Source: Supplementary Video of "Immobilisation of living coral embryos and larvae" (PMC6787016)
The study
The authors embed embryos and larvae of five broadcast-spawning reef corals from the Great Barrier Reef (Montipora digitata, Acropora millepora, Favia matthaii, Mycedium elephantotus, Platygyra daedalea) in low-gelling-temperature agarose (0.65 to 1.25% in filtered seawater). They test how embedding at different developmental stages affects survival, and whether larvae later freed from the gel can settle.

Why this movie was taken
It is the only supplementary video, and it is cited where the authors describe larvae while they are held in the gel. It appears to be a single light-microscope view in colour of one larva (the oval orange-pink body) on a dark background. No stain or fluorescent marker is mentioned, so the colour is presumably the larva's own. The species, larval age, exact agarose concentration and time since embedding are not stated for this clip. The small pale material beside the larva is not identified. There is no printed clock or scale bar, and the frame interval is not given.

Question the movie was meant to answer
What, if anything, does a larva held in agarose do over the clip, in position, orientation or shape, and does anything change in the space immediately around it?

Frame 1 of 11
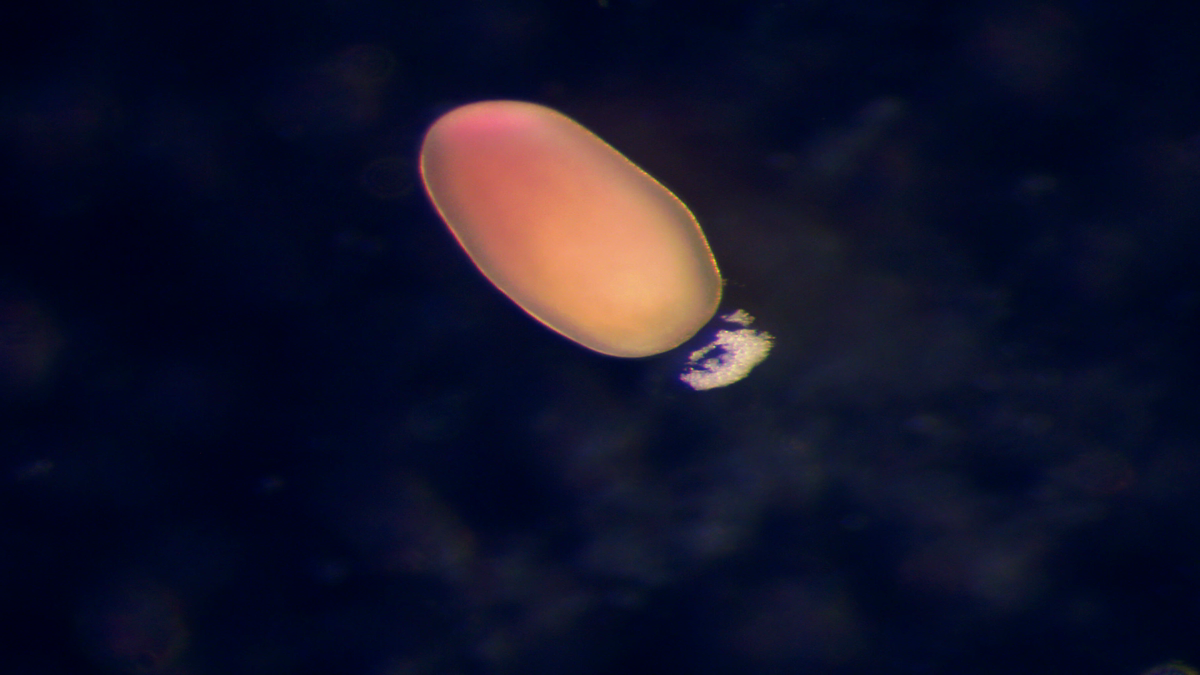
The subject is a coral planula, a swimming larva built from two epithelia. Its outer ectoderm typically carries one cilium per cell, along with mucus-secreting, stinging and sensory cells. A thin mesoglea separates this layer from an inner endoderm, which in young, non-feeding larvae is packed with maternal lipid. In free planulae, coordinated ciliary beating drives swimming, usually aboral end first and often with rotation about the long axis, while slower contractions of the body wall change its shape. Agarose should block travel yet let oxygen diffuse in, so the experiment asks whether the cilia and body wall keep working in confinement, and whether the larva can still turn within its pocket.

Here the larva is elongated, smooth and intact, with a translucent rim, probably ectoderm, around a dense core that fits lipid-rich endoderm. Pigment is uneven, with one end more strongly coloured than the other, which gives a natural landmark for any turning. No mouth is visible, so I cannot say which end is oral. Beside the less pigmented end lies a granular, crescent-shaped clump, perhaps mucus-bound debris or shed cells and lipid. It could reveal local flow or pushing. Cilia are not resolved, and one frame cannot show whether they are beating.

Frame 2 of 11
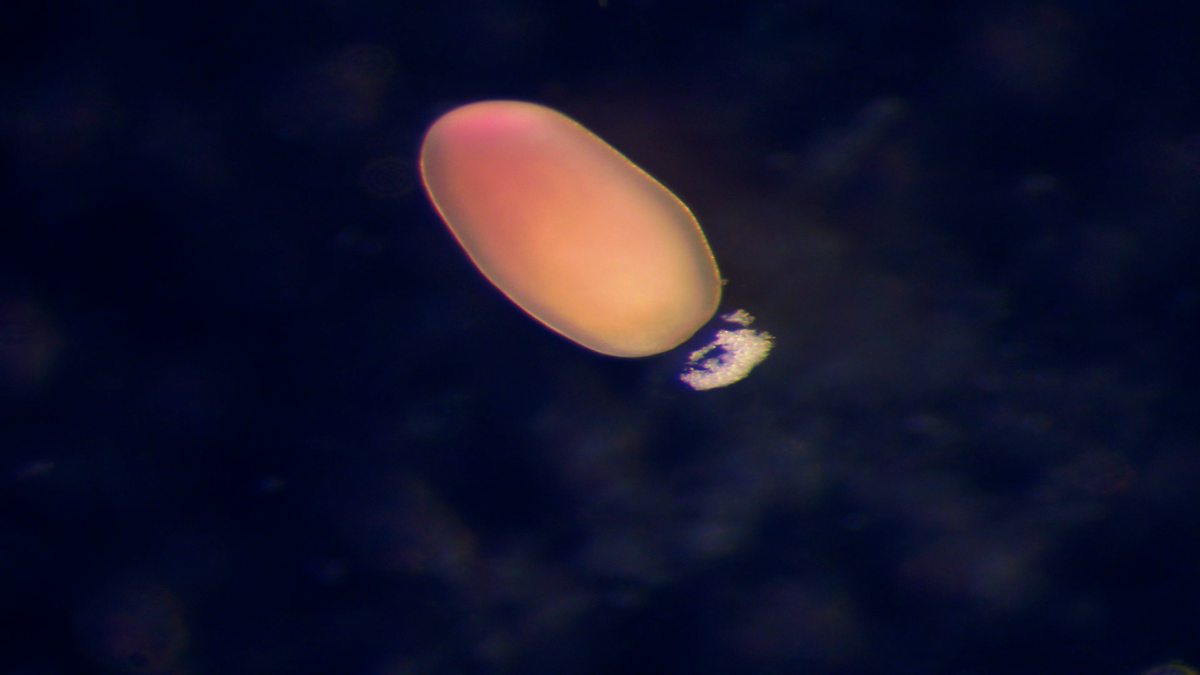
The larva holds its place and its outline, but it has probably begun to roll slowly inside its pocket. The faint mottling of its core slides away from the tag-side flank by about 3% of the body width, while the outline of the pigmented end stays put. The gel is therefore resisting net travel, yet the body can still slip round its long axis. Ectodermal cilia are the likeliest drive, since in free Acropora larvae they both propel and rotate the body (PMC13245902). They are unresolved here, and stirring of the soft interior beneath a still wall could look similar.

At the less pigmented end, a tiny tag on the ectodermal margin stands out more clearly and the margin facing the clump is very slightly flatter. A small body-wall contraction could do this, but so could an uneven end turning into profile. The granular clump keeps its shape and place, so there is no sign of strong flow or pushing there. It is probably held by gel or mucus, which would make it a poor tracer of weak currents.

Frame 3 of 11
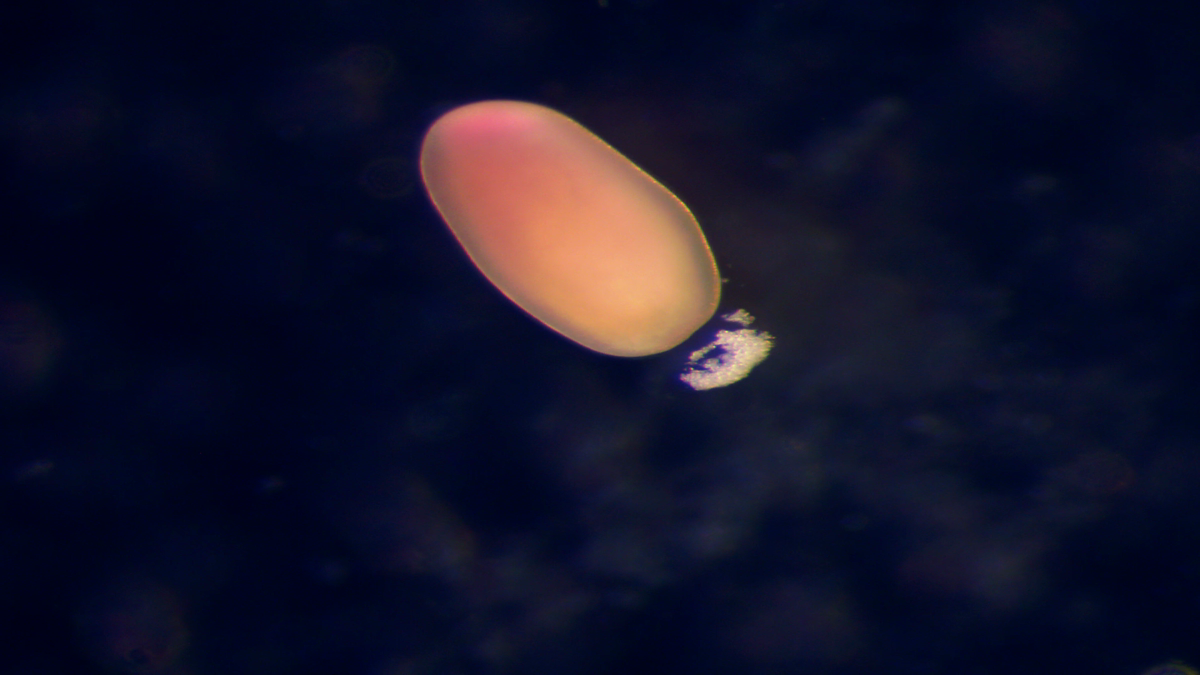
The larva keeps rolling very slowly without travelling. The mottling of its core slips a little farther from the tag-side flank, by about 2% of the body width, while the long axis and pigmented end hold their places. The rate has hardly changed, as expected from a small, steady ciliary drive against the wall of the pocket.

The margin facing the clump is slightly flatter still, and that pole has drawn in by less than 1% of the body length. A slow, local contraction of the body wall could do this, probably through the contractile bases of its epithelial cells, but so could a roll that brings a flatter side of the end into view.

The tiny tag looks thinner and slightly separate from the ectoderm, with a faint speck nearby. The core moves but the tag does not, so it may be a loose particle or a shred of mucus held just outside the surface. The larger clump stays put, so any current is too weak or too local to move it.

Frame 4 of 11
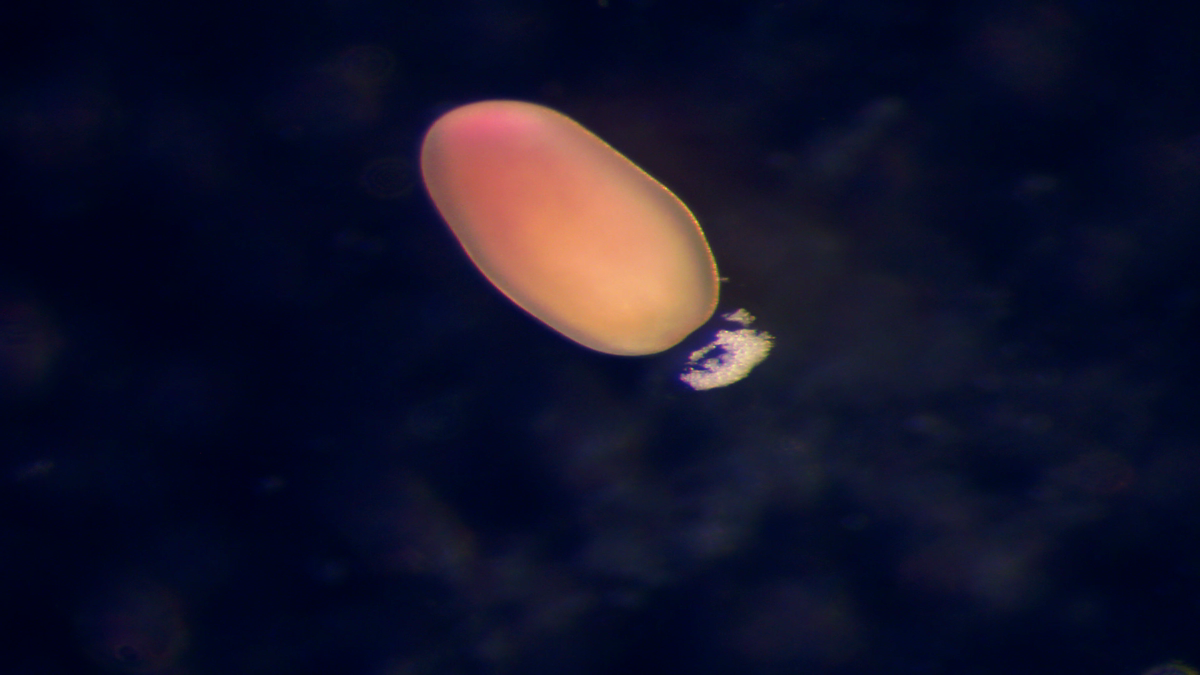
The larva's roll quickens while the wall of its less pigmented end draws in. The mottling of the core moves about 5% of the body width away from the tag-side flank, roughly twice the previous step. The ectodermal margin facing the clump is now straight, and its gap to the clump has widened by about a tenth. The clump and the outline of the pigmented end stay put, so the larva is not drifting.

Two processes could share in this. Contractile epithelial cells may be pulling the wall inward against the fluid and soft tissue inside, or a flattened side of the pole may be turning into profile. The body also shortens very slightly, as a weak contraction would do, but an asymmetric body could appear shorter as it rolls.

The tiny tag shows as a short projection with its tip at the same place, while the margin beside it has moved inward. The retreating wall is probably exposing more of a shred held in gel or mucus, so the tag is weak evidence for ciliary flow.

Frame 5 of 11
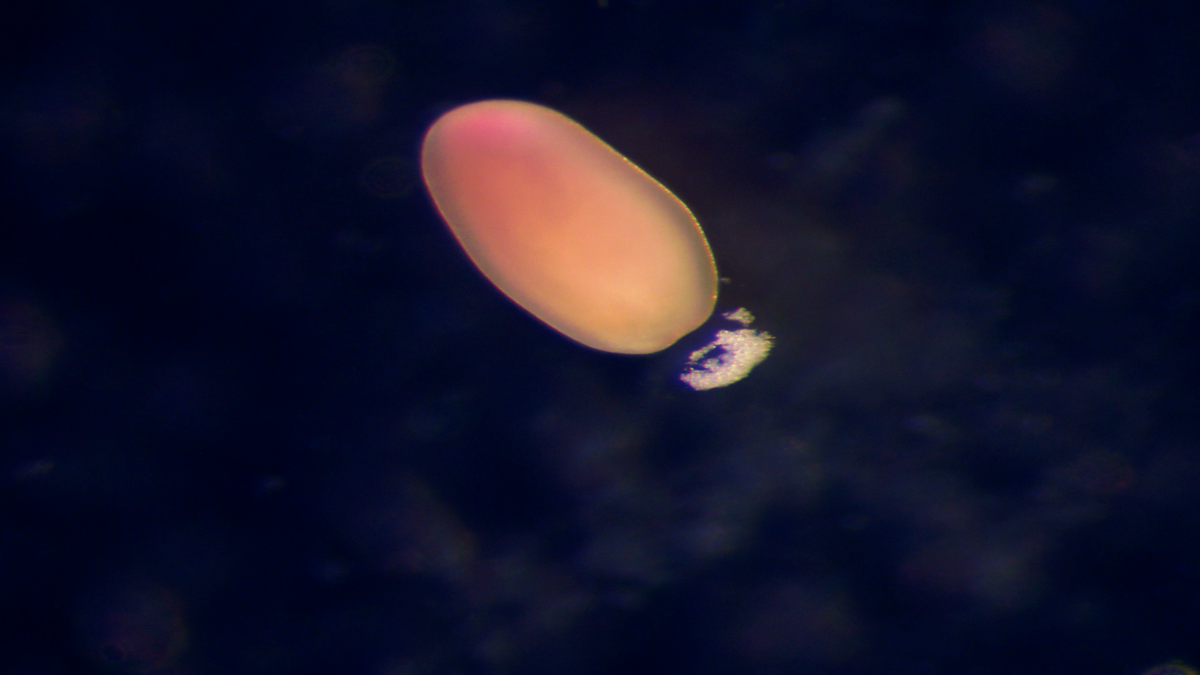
The larva's less pigmented end is now clearly drawn inward as the body goes on rolling. The ectodermal margin facing the clump has gone from straight to shallowly concave, and the shoulders on either side have pulled back slightly. Meanwhile the core's mottling slides farther from the tag-side flank, by roughly 6 to 8% of the body width, and a darker streak becomes more distinct nearer that flank.

The simultaneous roll leaves two readings of the dip. Contractile epithelial cells may be pulling the wall in, with the fluid and yolky tissue redistributing, or a hollow already present may be turning into profile. The larva's projected area has fallen by about 2% since the start and no compensating bulge is visible, so any displaced volume must be spread thinly or out of the plane. A dimple at one pole could mark the oral pore, but no opening is visible, so that remains a guess.

The gap to the clump has widened without the clump following, so the larva is not firmly stuck to it there. The tiny tag again looks partly separate from the ectoderm, which favours a shred lying outside the retreating surface.

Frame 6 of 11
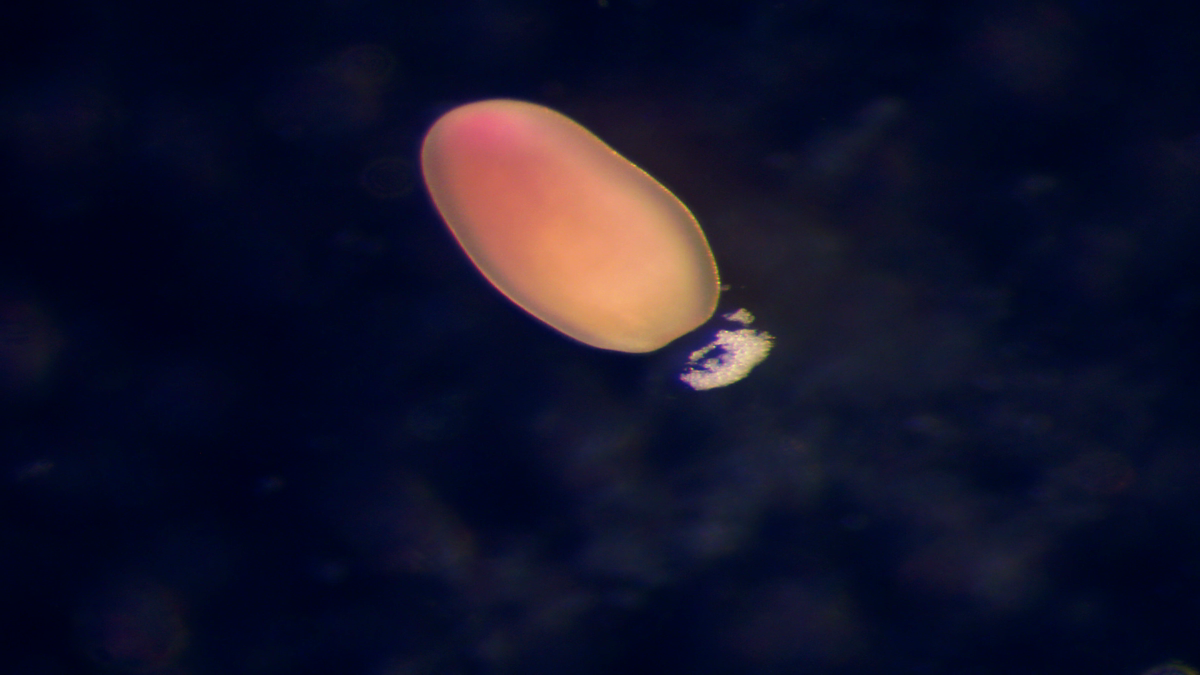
The larva's polar dip is moving across the pole rather than simply deepening. Its lowest point lies a little farther from the tag and nearer the opposite shoulder, which has drawn in and flattened. That is the direction in which the core's mottling is sliding, so a hollow carried round by the roll fits, although a contraction passing from cell to cell would also travel. The wall beside the tag, which had been retreating, now edges outward again, though not yet past its starting place. This may be interior volume being displaced, or a fuller side of the end rolling into view.

The rest of the outline hardly changes. The tag-side flank shows at most a faint hollow, about 1% of the body width deep, too slight to call a constriction.

The tag has shifted along the ectoderm toward the clump, which has not moved. A shred fixed in gel would not do this, so the tag is now probably carried by the moving wall, cilia or mucus. The pigment patch also starts to move away from the tag-side flank, so the larva turns and deforms without travelling.

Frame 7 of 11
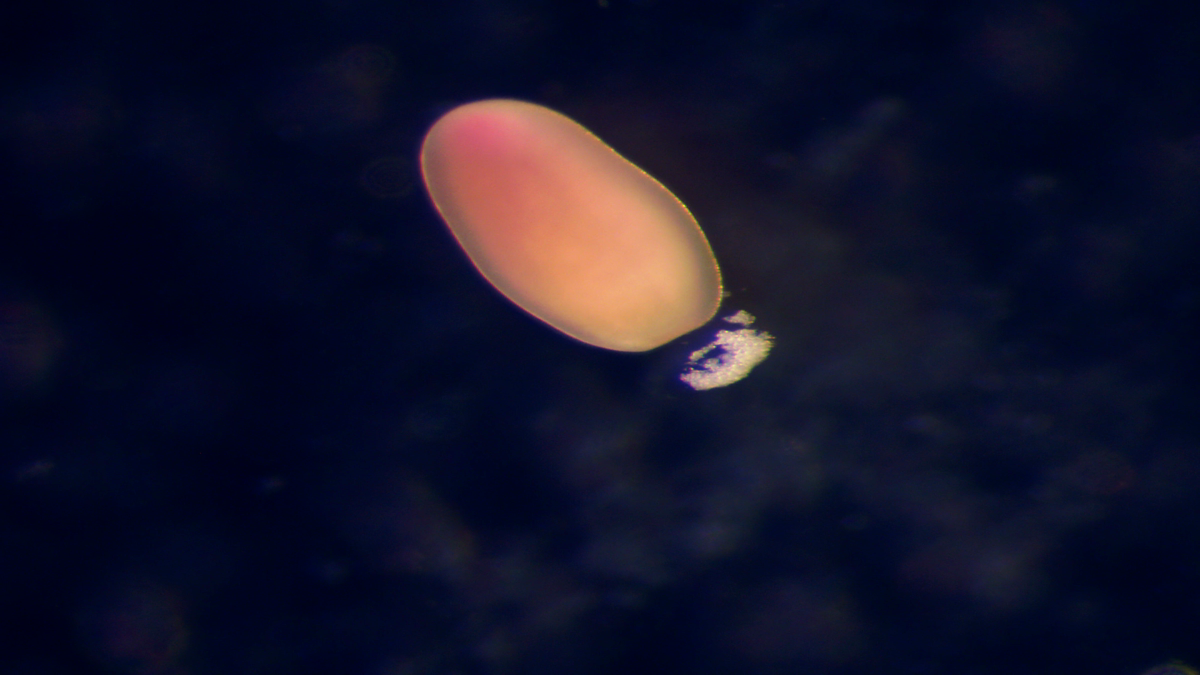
The larva's polar face straightens because the corners on either side of the dip shift, rather than because the dip springs back. The wall on the tag's side now pushes out past its starting position, the shoulder farther from the tag draws in a little more, and the middle of the face stays about where it was. The pole is thus leaning toward the tag's side. Contractile epithelial cells may be squeezing the far shoulder and moving soft interior across the pole, but the core's mottling also slides by about 7% of the body width, so the roll is probably bringing a differently shaped side into profile as well.

The tag has moved farther along the margin toward the clump, still touching the ectoderm, and the pigment patch has shifted again. The bulging wall could carry the tag, so it does not demonstrate ciliary transport. A tiny speck appears in the gap between the polar face and the clump. It may have come into focus or been swept out from behind the bulge. The main clump stays still, and the larva as a whole does not travel.

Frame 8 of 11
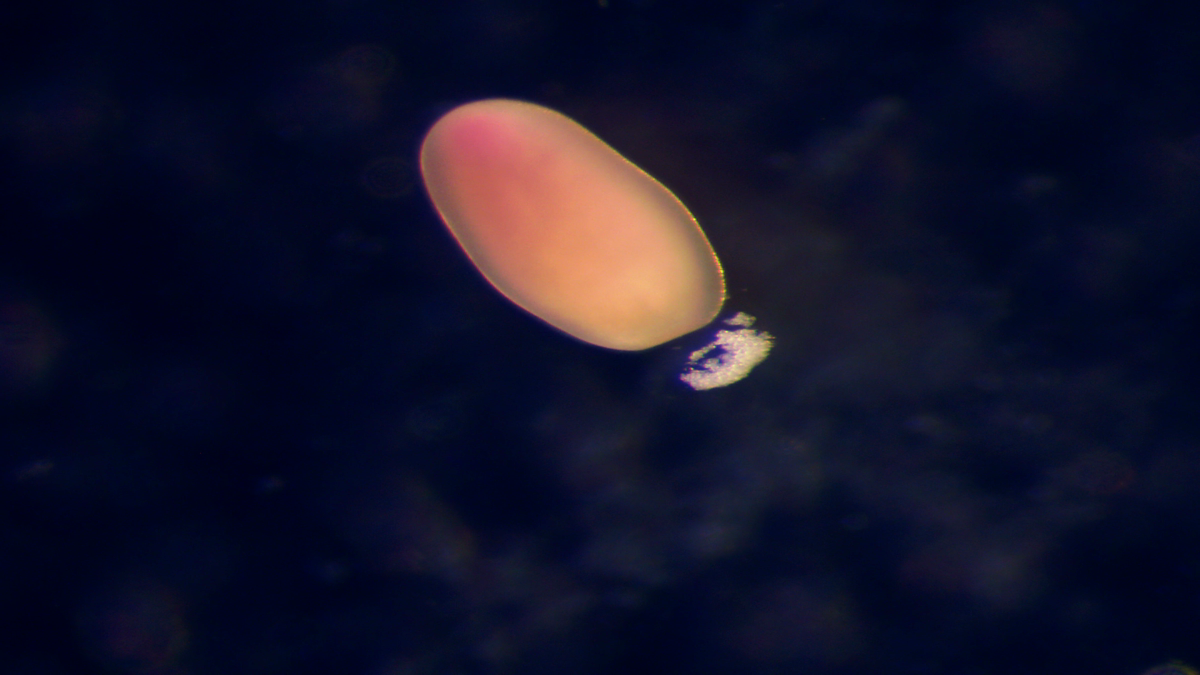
The larva is pushing its less pigmented end toward the tag's side as it rolls, so the pole changes shape without travel. The ectodermal wall near the tag bulges farther toward the clump, by about 1 to 2% of the body width, while the opposite shoulder draws in by a similar amount. The polar face is now straight, so its earlier dip has not returned. Sustained contraction of epithelial cells could shift the soft, lipid-rich interior this way, as could an asymmetric end turning within the pocket. The flank above the bulge scarcely moves, so nothing shows that it is being squeezed.

The tag has crept farther toward the clump and now barely projects from the ectoderm. The pigment patch has edged farther from the tag-side flank and the core's mottling has slid the same way, which together favour a slow roll, perhaps driven by cilia.

The small fragment nearest the bulge is nudged toward the main clump. The tiny speck off the polar face slides along that face, away from the tag's corner. It could be dragged by the turning surface, or carried by displaced fluid or ciliary flow. The main clump stays still.

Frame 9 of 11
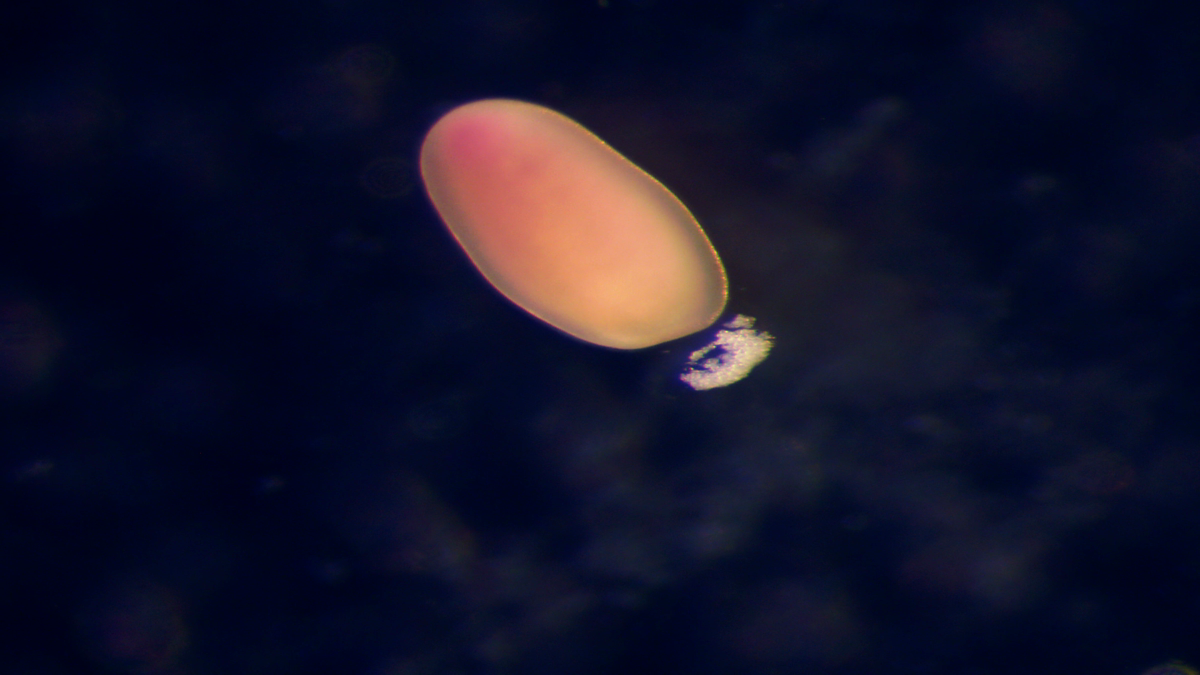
The larva keeps deforming and slowly turning inside its pocket, still without travelling. The wall on the tag's side swells slightly farther, bringing the corner nearest the clump closer to it, while the opposite shoulder draws in. Displacement of the soft interior by contractile epithelial cells would fit, and so would an uneven pole rolling into profile. The flank above the swelling keeps its outline.

The pigment patch has again moved away from the tag-side flank and is showing more fully on the near face. The finer mottling of the core has changed too much to follow feature by feature. The tag no longer projects from the ectodermal outline, perhaps because it has rolled out of profile or been covered by the swelling wall. The patch strengthens the case for a slow partial roll, though internal flow or detachment of the tag remains possible.

The small fragment beside the bulge has shifted closer to the main clump, supporting pushing by the wall. The speck off the polar face has moved farther along it, away from the clump, so there is some freedom in the space around the larva. The main clump stays put.

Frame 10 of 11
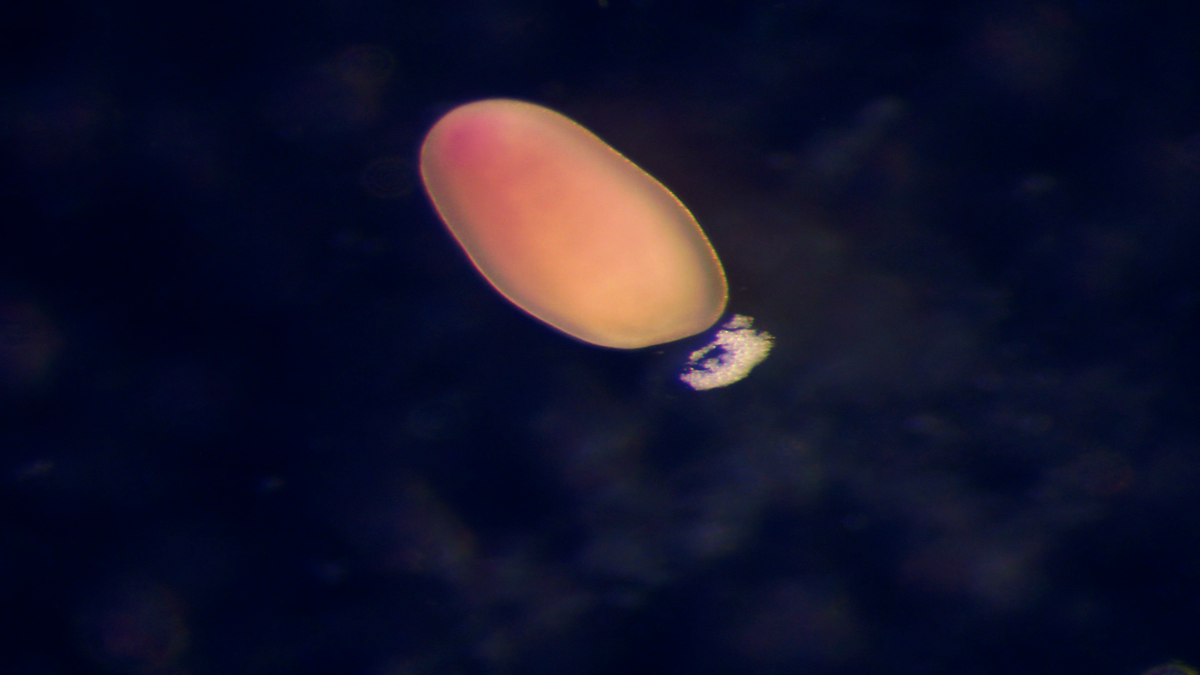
The larva is mainly rolling now, with little further change of shape. The pigment patch has moved again away from the tag-side flank, and the core's mottling slides the same way by about 5 to 7% of the body width. Meanwhile the corner beside the clump and the polar face are nearly where they were. Pigment shifting inside a steady outline favours a slow roll about the long axis, probably driven by cilia, although stirring of the interior could look similar.

The steady outline is informative in itself. The tag-side flank and the pigmented end have kept almost the same contour while pigment has passed beneath them. A body with its own fixed hollows should carry them round, so either these regions are nearly round in section or the gel pocket is holding their shape. Only the pole facing the clump has changed outline much.

The speck off the polar face has moved a little farther from the clump, consistent with drag from the turning surface or weak local flow, perhaps ciliary. The main clump holds still and the fragment barely shifts, so any current must be very local.

